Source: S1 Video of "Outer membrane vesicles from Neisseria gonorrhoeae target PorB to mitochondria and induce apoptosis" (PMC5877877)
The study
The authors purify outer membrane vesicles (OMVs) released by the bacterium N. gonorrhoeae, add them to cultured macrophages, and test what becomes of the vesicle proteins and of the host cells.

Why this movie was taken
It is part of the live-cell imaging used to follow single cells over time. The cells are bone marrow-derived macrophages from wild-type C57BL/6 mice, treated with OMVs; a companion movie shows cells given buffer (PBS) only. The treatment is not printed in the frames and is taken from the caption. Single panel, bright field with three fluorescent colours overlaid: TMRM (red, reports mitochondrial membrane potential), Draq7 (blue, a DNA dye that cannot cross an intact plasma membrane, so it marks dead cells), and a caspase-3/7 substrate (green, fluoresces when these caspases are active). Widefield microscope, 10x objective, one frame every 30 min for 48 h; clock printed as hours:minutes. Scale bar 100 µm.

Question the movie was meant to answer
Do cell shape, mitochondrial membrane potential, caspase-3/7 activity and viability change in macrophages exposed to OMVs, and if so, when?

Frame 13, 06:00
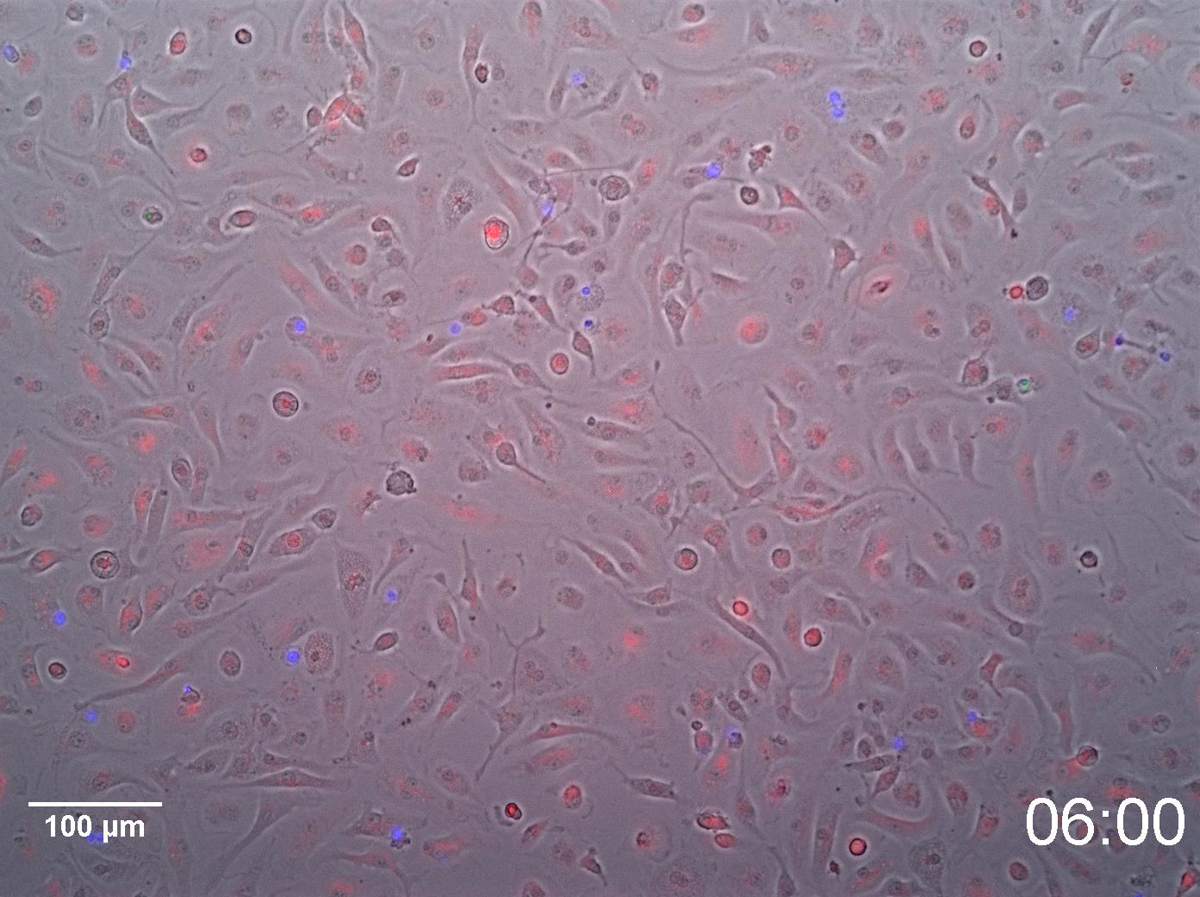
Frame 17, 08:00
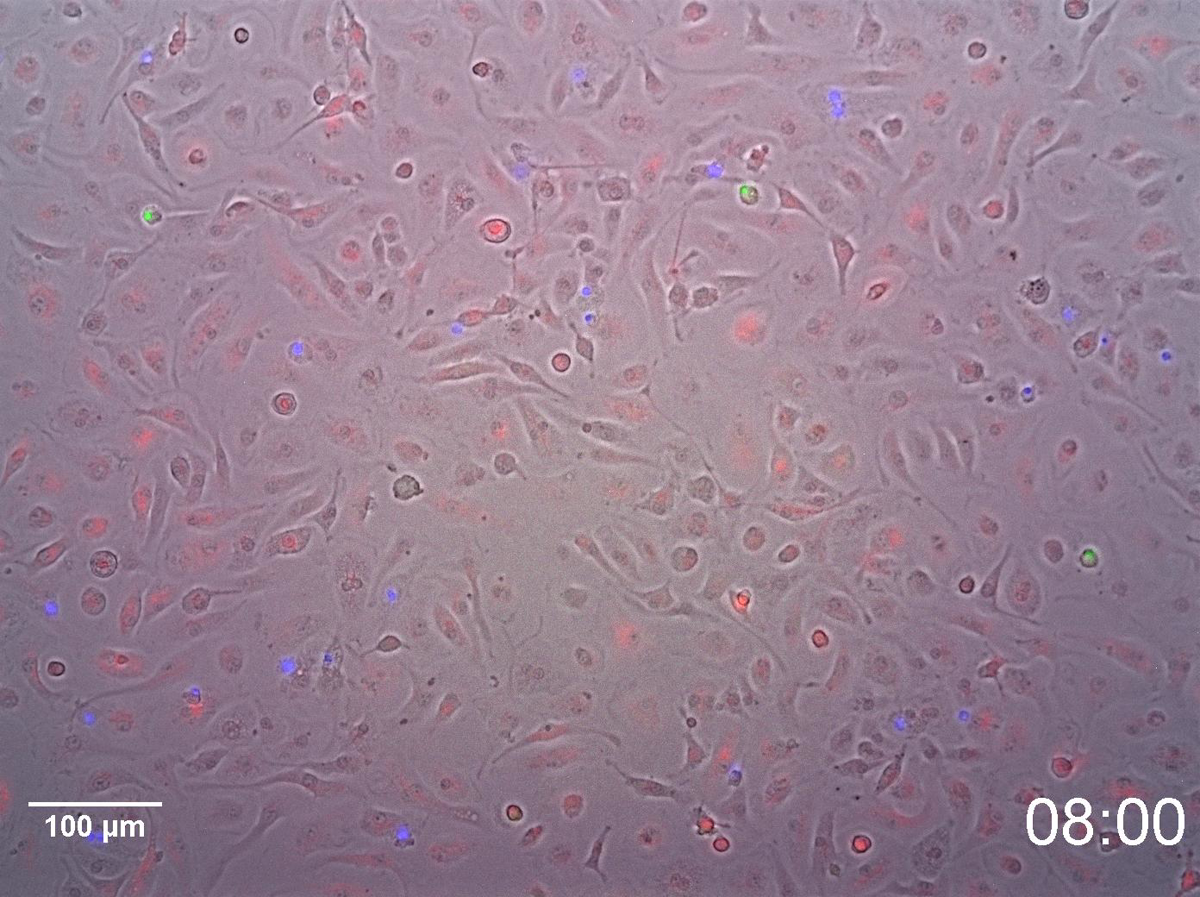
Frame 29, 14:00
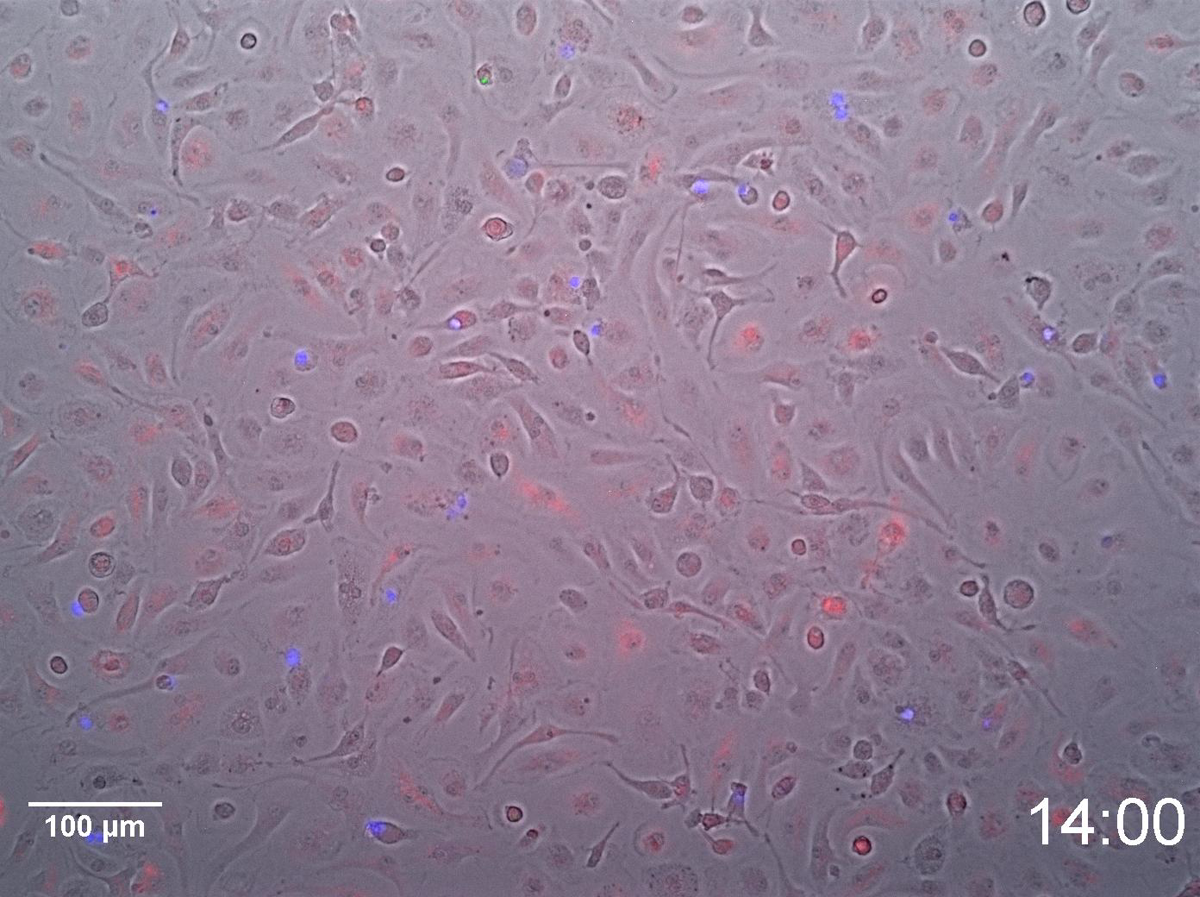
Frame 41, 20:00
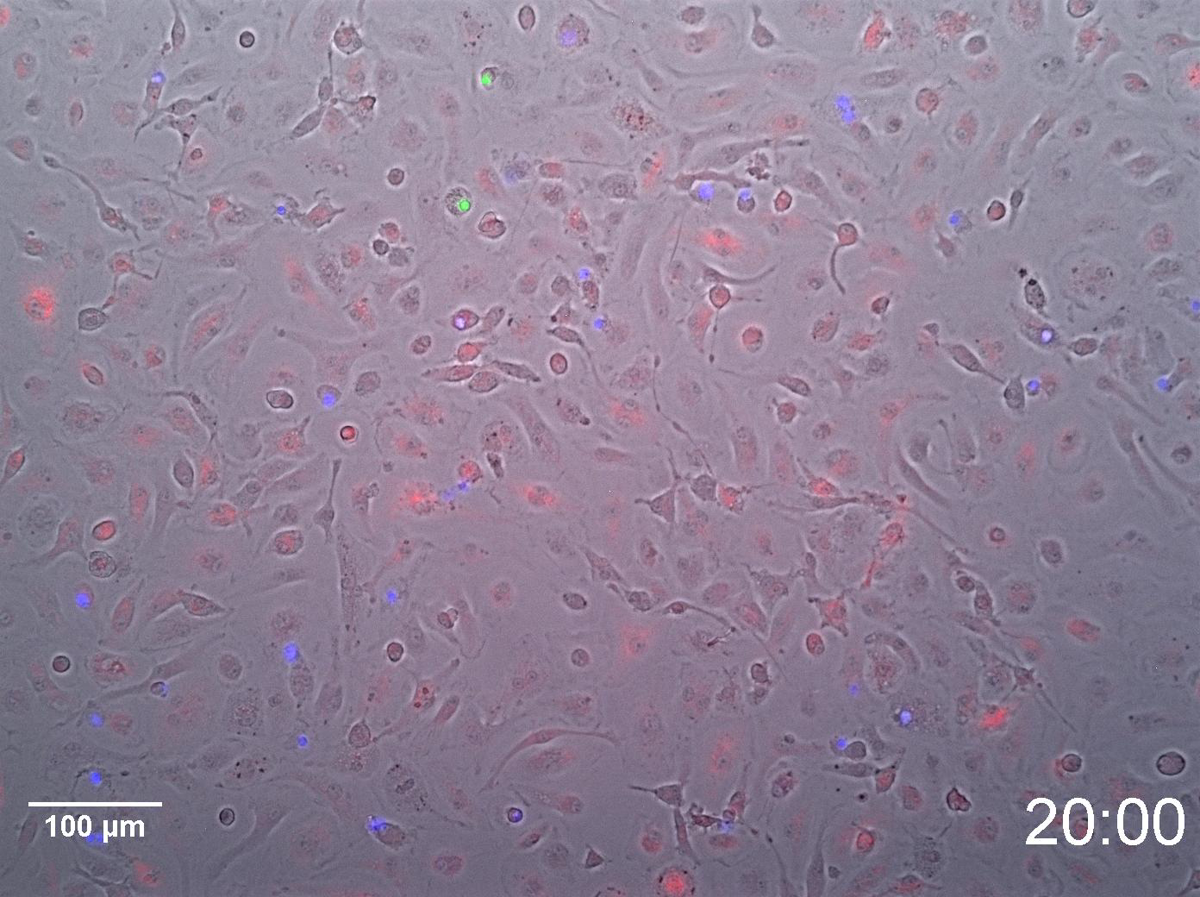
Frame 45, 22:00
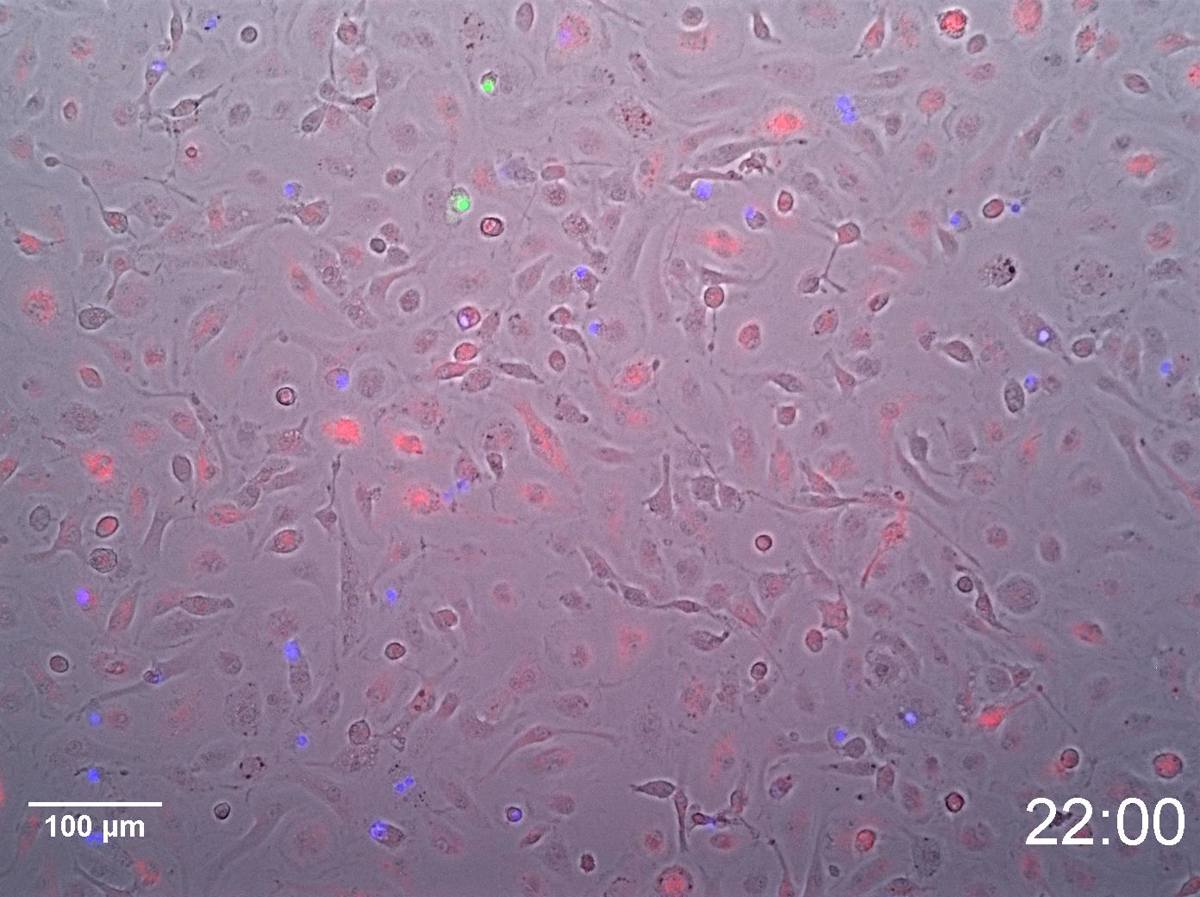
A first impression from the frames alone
Reversible population-wide TMRM dip without a matching wave of death. Frames and notes: TMRM contrast in survivors falls to less than half at about 9-12 h and largely returns by 28 h, with no matching rise in caspase-3/7 or Draq7. The earlier comparison found no such dip in the PBS movie. Established: gonococcal OMVs can lower mitochondrial potential through PorB in epithelial cells. Inference: vesicle cargo may partly depolarise most macrophages, and most then recover by clearing or replacing damaged mitochondria, so depolarisation alone would not commit a cell to death. Alternatives are a metabolic response to LOS/TLR signalling, dye redistribution, or display scaling, since the overlay background also changes at 8-12 h.

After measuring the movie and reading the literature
Most macrophages' mitochondria dim; some later rebound
In this movie, bacterial vesicles cut a mitochondrial charge signal by more than 40% in 76 of 97 reliably followed macrophages within about 13 hours, and a part of these, at most 42 of the 76, were clearly brighter again at about 28 hours.

What could not be tested comes first: there is no raw TMRM, calibration, second OMV well, PorB-negative vesicle or mitophagy marker here. Cause and mechanism are therefore untested, and the counts describe one field.

Macrophages given gonococcal vesicles dim, and a part of them rebound. The contrast of TMRM-bright structures falls from 39 to 16-17 display units by 10-12 h and returns to 28-31 by 22-28 h, while PBS stays level over the dip. I followed cells by bright-field texture, so that a dim cell could not drop out for lack of red, and kept only tracks that returned to their start when run backwards. In 97 OMV cells the median goes 15.7, 6.7, 10.3; in 54 PBS cells it goes 14.2, 14.6, 10.2. More than 40% of the signal was lost in 76/97 OMV cells against 8/54 in PBS. Of the 76, 42 rose, 31 reached three quarters of baseline and 27 stayed low. Selecting on odd frames and scoring on even frames gave 44/75 rising against 0/9 in PBS. Against this, only about half of 14 randomly drawn risers convinced me by eye; stained debris or red neighbours inflate some. Forty-two is an upper figure.

Clipping, focus, repeats and uneven light do not explain the dip. Cell flattening and dye redistribution remain possible. The movies share a technical red dip at 30-36 h.

Death does not track the dip. Draq7 objects reach 27 by 10 h, stay at 22-26 until 22 h, and climb to 70 by 48 h. Of 52 dimmed cells followed to 48 h, 47 were Draq7-negative, though cells lost from tracking make this optimistic. Dip depth did not separate eight dying cells.

The paper already plots the core. Fig 9B falls to about 57% TMRM-positive and rises to 67-70%; caspase-inhibited cells fall equally and recover to about 85%; PBS also dips slightly. Death in Fig 9A starts after 15 h. The passages read report only the loss, and Fig 10 plots no TMRM. What the movie adds is that some of the same cells fade and return.

PorB-bearing vesicles depolarise HeLa mitochondria and trigger mitophagy. LPS alone raises TMRM in these macrophages, so it could drive the rise but does not readily explain the fall. The first reader's observation stands, narrowed from 'most recover' to 'some recover'; its mechanism is open.

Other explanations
1) Display scaling, illumination, focus: against - PBS flat at 8-14 h, no clipping, fine/coarse ratio steady, all sectors alike. Well-specific scaling cannot be excluded without raw data; Fig 9B argues against. 0.05.
2) Loss of dim cells or track switching making a false recovery: against - loop-closed tracks and split-half give the same result, PBS fallers do not rise; for - engulfed stained debris and red neighbours inflate some cells. 0.05 as main cause, but it lowers the number recovered.
3) Dye redistribution, plasma-membrane potential, dye efflux, or cells flattening under a widefield lens: for - some rounded cells spread as they dim, and I did not correct for cell thickness; against - integrated red falls about 70%, and the higher background in the OMV movie is not confined to the dip. 0.2.
4) Within the main reading, which signal causes which limb: LPS alone RAISES TMRM in BMDMs up to 24 h with unchanged plasma-membrane potential, so TLR signalling fits the rise better than the fall; V. vulnificus OMVs lower TMRM through TNF, so an inflammatory fall stays open. E. coli OMVs lacking PorB kill few cells (Fig 10C), but TMRM was not plotted for them.

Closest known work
Nearest: PMC5877877 (opened, source) - same movie and assay; Fig 9B plots the fall and partial rebound as per cent positive cells. Left as new: the same individual cells fade and return (at most 42/76), and the fall reaches 76/97 cells in this field against the paper's 40% by a positive/negative count.
PMC10891091 (passages read): gonococcal OMV PorB lowers TMRM in HeLa and triggers mitophagy; epithelial cells, no recovery curve in the passages read.
PMC11946910 (passages read): LPS alone raises TMRM in BMDMs to 24 h; opposite sign to the fall, possible driver of the rise.
PMC13200333 (passages read): V. vulnificus OMVs lower TMRM in J774A.1 at 4 h through TNF; no recovery in the passages read.
PMC2759283 (abstract opening only): PorB breaks down potential and sensitises cells to apoptosis.
PMC4352766 (abstract opening only): partial mitochondrial permeabilisation without death.

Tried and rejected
As causes of the 9-12 h dip: display clipping, saturation, defocus, repeated frames, local illumination. As causes of the rise: track drift and regression to the mean. Set aside: the 30-36 h red dip shared with PBS. No support: dip depth as predictor of death (8 dying cells, p=0.26); released dye as cause of raised background. Dropped from my first draft: 'many are still in place at 48 h' resting on 69 unclosed tracks, replaced by 47/52 closed Draq7-negative tracks. Searches found no macrophage OMV recovery curve.

